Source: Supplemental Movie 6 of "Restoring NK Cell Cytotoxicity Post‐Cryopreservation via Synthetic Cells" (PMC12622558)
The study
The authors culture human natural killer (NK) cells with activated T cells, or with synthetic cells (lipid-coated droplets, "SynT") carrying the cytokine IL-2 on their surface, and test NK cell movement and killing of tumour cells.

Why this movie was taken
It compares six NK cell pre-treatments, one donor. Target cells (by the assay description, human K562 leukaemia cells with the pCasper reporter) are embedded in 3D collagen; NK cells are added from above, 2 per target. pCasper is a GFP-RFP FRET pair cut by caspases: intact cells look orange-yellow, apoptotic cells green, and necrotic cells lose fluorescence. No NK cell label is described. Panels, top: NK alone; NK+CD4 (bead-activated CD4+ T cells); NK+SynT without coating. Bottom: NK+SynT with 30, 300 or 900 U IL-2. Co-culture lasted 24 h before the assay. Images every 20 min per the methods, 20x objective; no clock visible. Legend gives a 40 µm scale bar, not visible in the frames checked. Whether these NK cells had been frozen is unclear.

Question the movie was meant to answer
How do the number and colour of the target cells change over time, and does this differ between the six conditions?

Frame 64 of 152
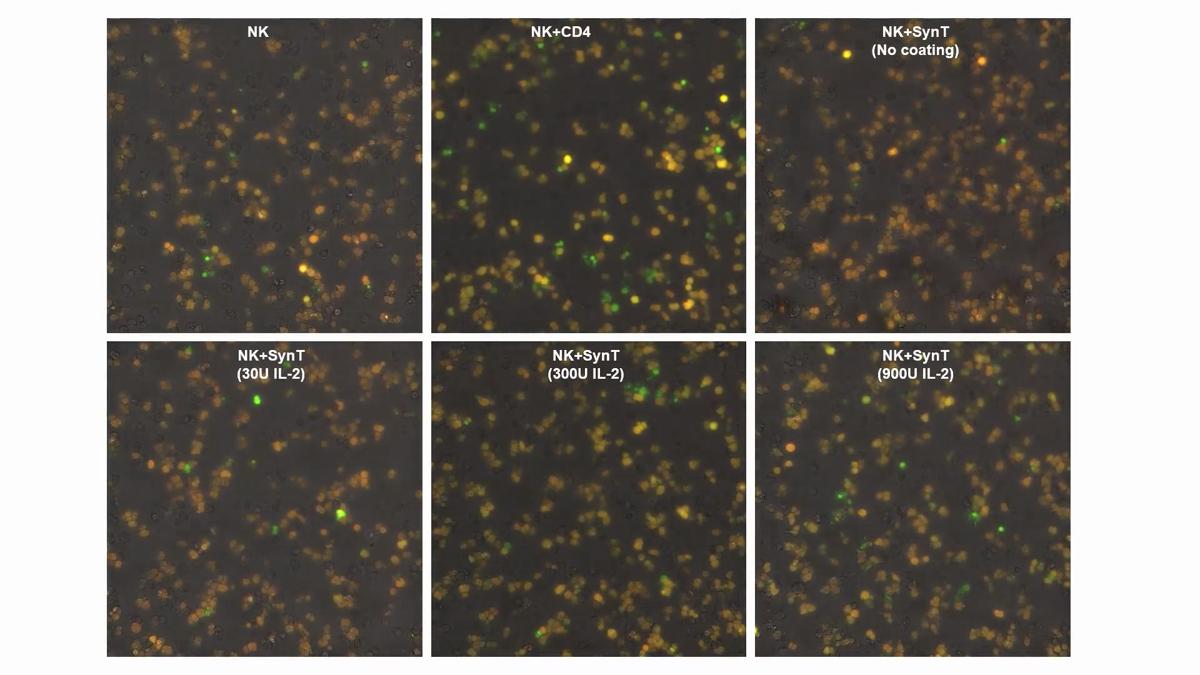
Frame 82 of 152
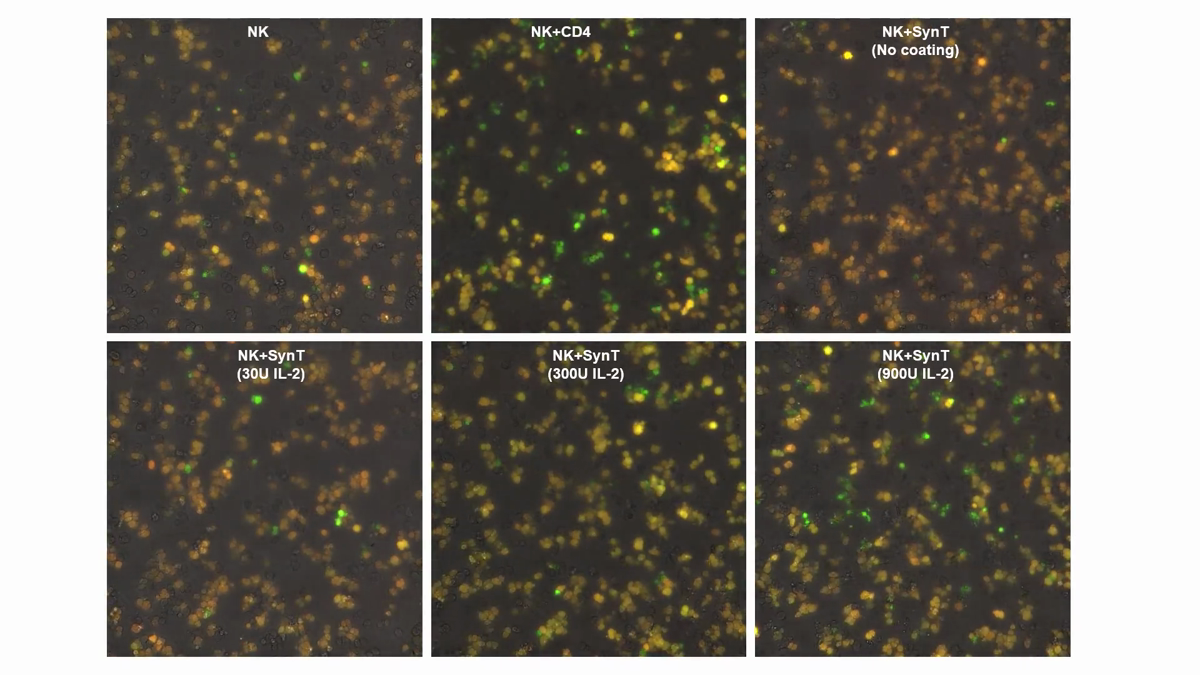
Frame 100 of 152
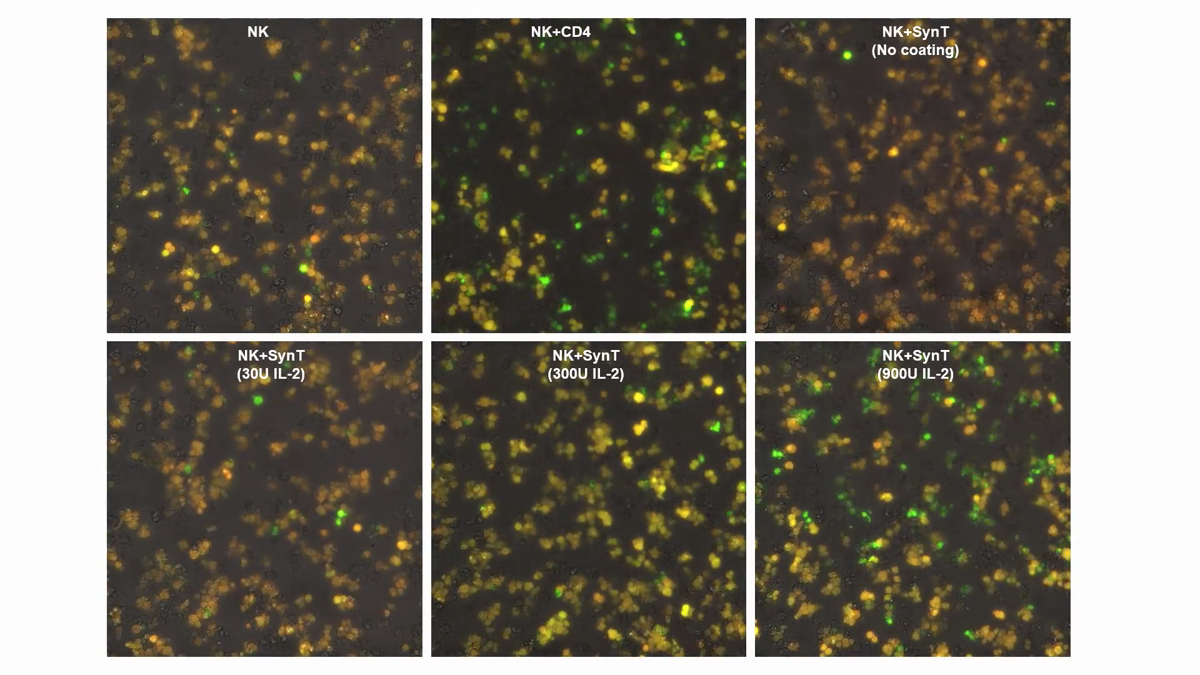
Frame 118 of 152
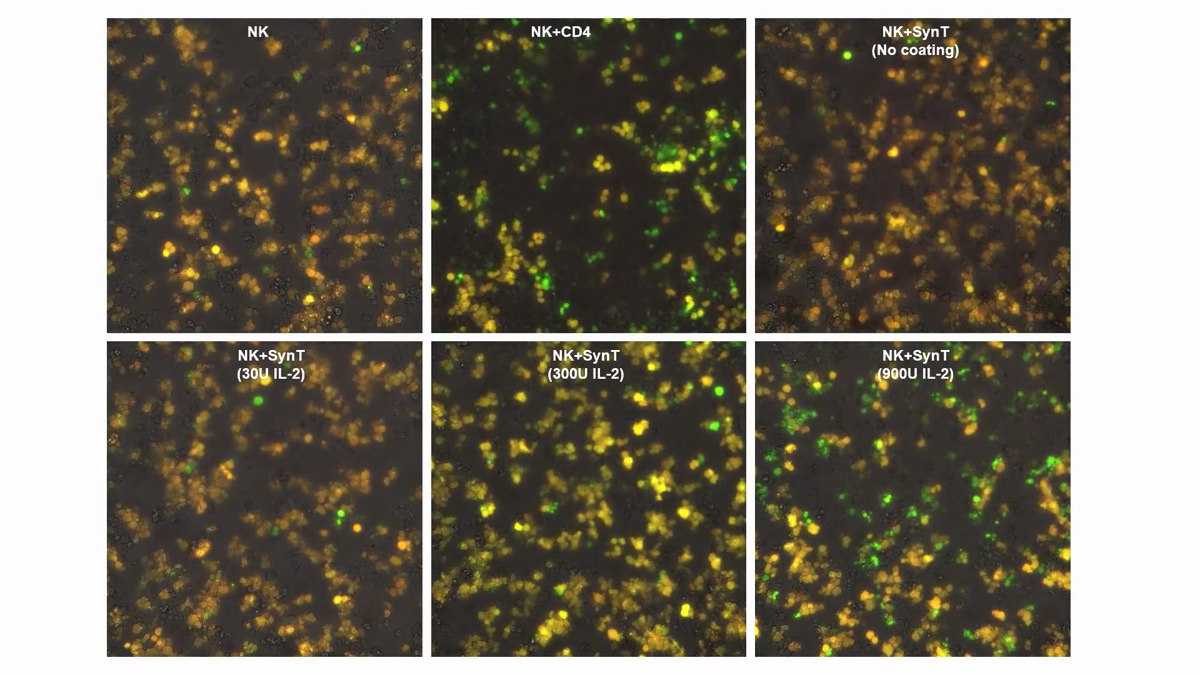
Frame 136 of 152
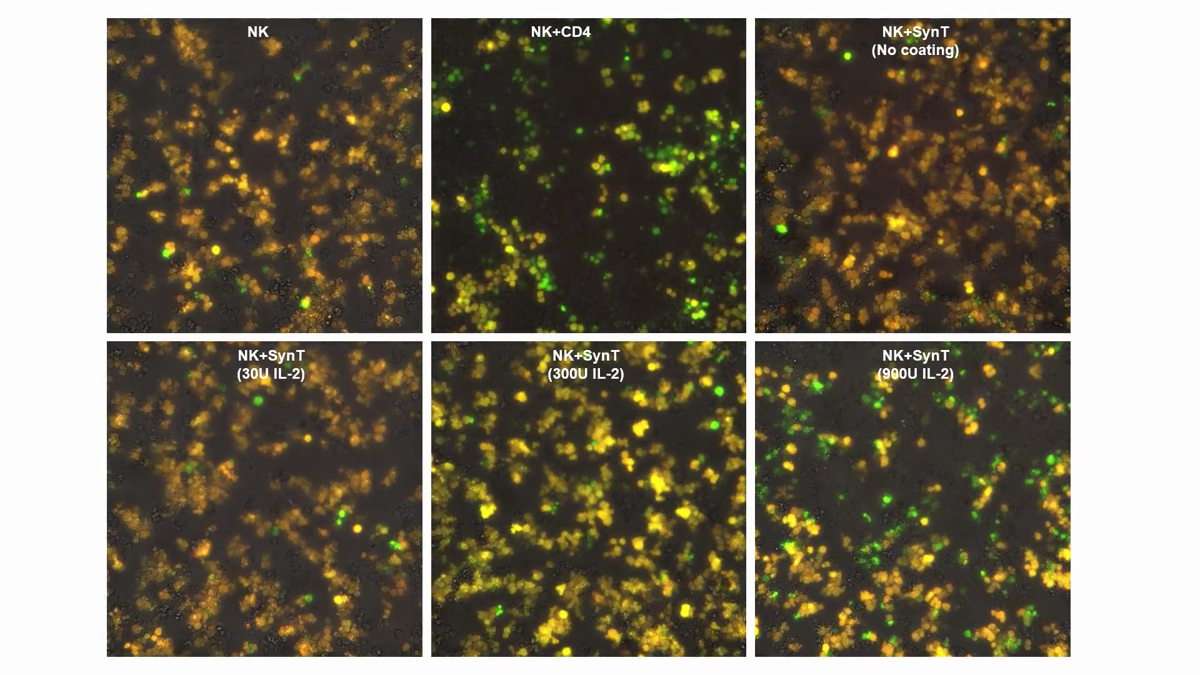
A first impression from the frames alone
Two styles of apoptosis: compact, bright and long-lasting versus dim, fragmented and short-lived. Seen: several apoptotic targets in the weakly killing panels (two at the right of 300 U, one near the top and one at the left edge of uncoated) switch as bright, mostly compact cells and hold cleaved pCasper for a long time. One 300 U cell keeps it from about frame 86 to 145. In NK+CD4 and 900 U many cleaved targets are dimmer, broken into pieces, grouped and then fade. Established: granzyme/perforin attack and intrinsic apoptosis both activate caspases but can differ in membrane damage. Inference: the compact style may be spontaneous death and the fragmented style NK killing, so shape and reporter lifetime could separate them without an NK label. Focus and starting brightness are competing explanations.

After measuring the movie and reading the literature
Dying targets vary, without two clear styles
Leukaemia cells dying among NK cells differ in brightness, break-up and how long they stay green; strong-killing panels have somewhat more broken deaths and faster fading, but in 36 hand-scored deaths break-up did not predict how long the signal lasted, so two separate death styles were not shown.

The tests that would settle this could not be run: there is no NK label, membrane dye, perforin blockade or target-only panel, so no death can be tied to a cause. The first reader's own refutation condition was also not met, since signal loss still differs between panels with brightness matched.

A pCasper target turns green when caspases cut the reporter and goes dark when its membrane fails. The proposal was two styles: compact, bright and lasting in weak panels; dim, broken and brief in NK+CD4 and 900 U. All four named cells exist. Two of the four break up or bleb, one shows no break-up, and one switches too late to follow. Three were visibly bright before switching.

I tracked 155 deaths. Deaths in strong panels are not dimmer (58.7 v 55.1, p=0.58), and peak brightness follows brightness before the switch (rho 0.61). Brighter deaths are less compact, not more (rho -0.33). So the brightness half of the proposal fails.

The other two parts partly hold. Strong panels have lower lowest solidity (0.90 v 0.93, p=0.005); by eye, 13 of 18 were fragmented against 7 of 18 (p=0.09, partly blind). Signal also halves sooner (30 v 57 frames, p=0.013), in every brightness bin. NK+CD4 is fastest (23 frames); 900 U and 300 U are equal (39); NK alone and 30 U never reach half, with few events. I did not test 900 U against the three weakest panels.

Do shape and duration go together? In 36 scorable deaths they did not: half-signal 41.5 frames if fragmented, 44 if compact (p=0.68). The sample is small and about 44% ran to the end, so a weak link is not excluded. By panel, 24 of 36 sorted as predicted and 12 did not.

Cells green from the start might show spontaneous death. All 28 have solidity of 0.96 or more, which favours the first reader, but many are tiny, NK cells were already present, and one bright round cell is dim fragments by frame 60. In Movie 5, Iso NK holds compact, dim and fragmented green targets together; one compact cell in NK alone lasts longer than its Iso NK counterpart.

I favour a continuum (0.6): reporter level sets brightness, break-up is variable, and signal fades sooner under heavier killing. The cause of fading is untested; blur and crowding contribute. The source figures opened (1, 4, 6) plot apoptosis, necrosis and live counts. Variable death form under NK attack is described in PMC6092488. What is left is faster fading in NK+CD4, one donor, one field.

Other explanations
1) Spontaneous death compact and lasting, NK killing broken and brief, 0.2. For: panel differences above; 28 of 28 objects already green by frame 12 have median solidity 0.96-1.0, though small objects score high. Against: shape and lifetime not linked in 36 events; brightness of the early objects runs 34-102; one bright round early cell is reduced to dim fragments by frame 60. Early objects are an imperfect control: NK cells were already added, and the 9/10 jump breaks tracks. NK contact or a target-only panel is needed and absent.
2) Granule v death-receptor killing, 0.05: no reporter here separates them.
3) Measurement only (focus, crowding, merged pieces, track breaks), 0.15: edge sharpness is lower in strong panels (1.69 v 2.06, p=0.007); crowding is higher there. Likely contributes whichever reading holds.

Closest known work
PMC6092488 (opened), nearest: single-cell granzyme and caspase reporters in HeLa under NK attack; rounding often, blebbing, but also shrinkage without typical blebbing; warns that morphology is hard to see in suspension targets. Same: death form varies. Differs: adherent cells, 2D, no reporter persistence after death. 
PMC12622558 (opened): same movie; apoptosis/necrosis and live counts only.
PMC4820656 (opened): K562 in microwells, spontaneous death in a few percent of wells, about 5-7% dead at start; calcein, no death shape in the passages read.
PMC6650390 (opened): NK cells in collagen; nothing on death styles in the passages found.
PMC9388638 (not opened): its reference list names Prager 2019 on granzyme B to death receptor switching.
Left as new: only the panel difference in how long cleaved signal lasts, one donor, cause unknown.

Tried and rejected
Strong v weak brightness: no difference. Shape as predictor of lifetime: none in 36 scored events; in all 155, pieces v lifetime rho 0.01, but lowest solidity v lifetime rho -0.48 (longer tracks sample more minima). Fragmented events tended to be brighter before the switch (57 v 33, p=0.09). Brightness matching did not remove faster loss in strong panels. Early green objects as spontaneous-death control: confounded. Movie 5 at 40-frame steps: the NK-alone compact cell is green from frame 280 to 515, the compact Iso NK cell at the right edge from about 200 to 320 and gone by 360; that is 1 v 1, in the first reader's direction.

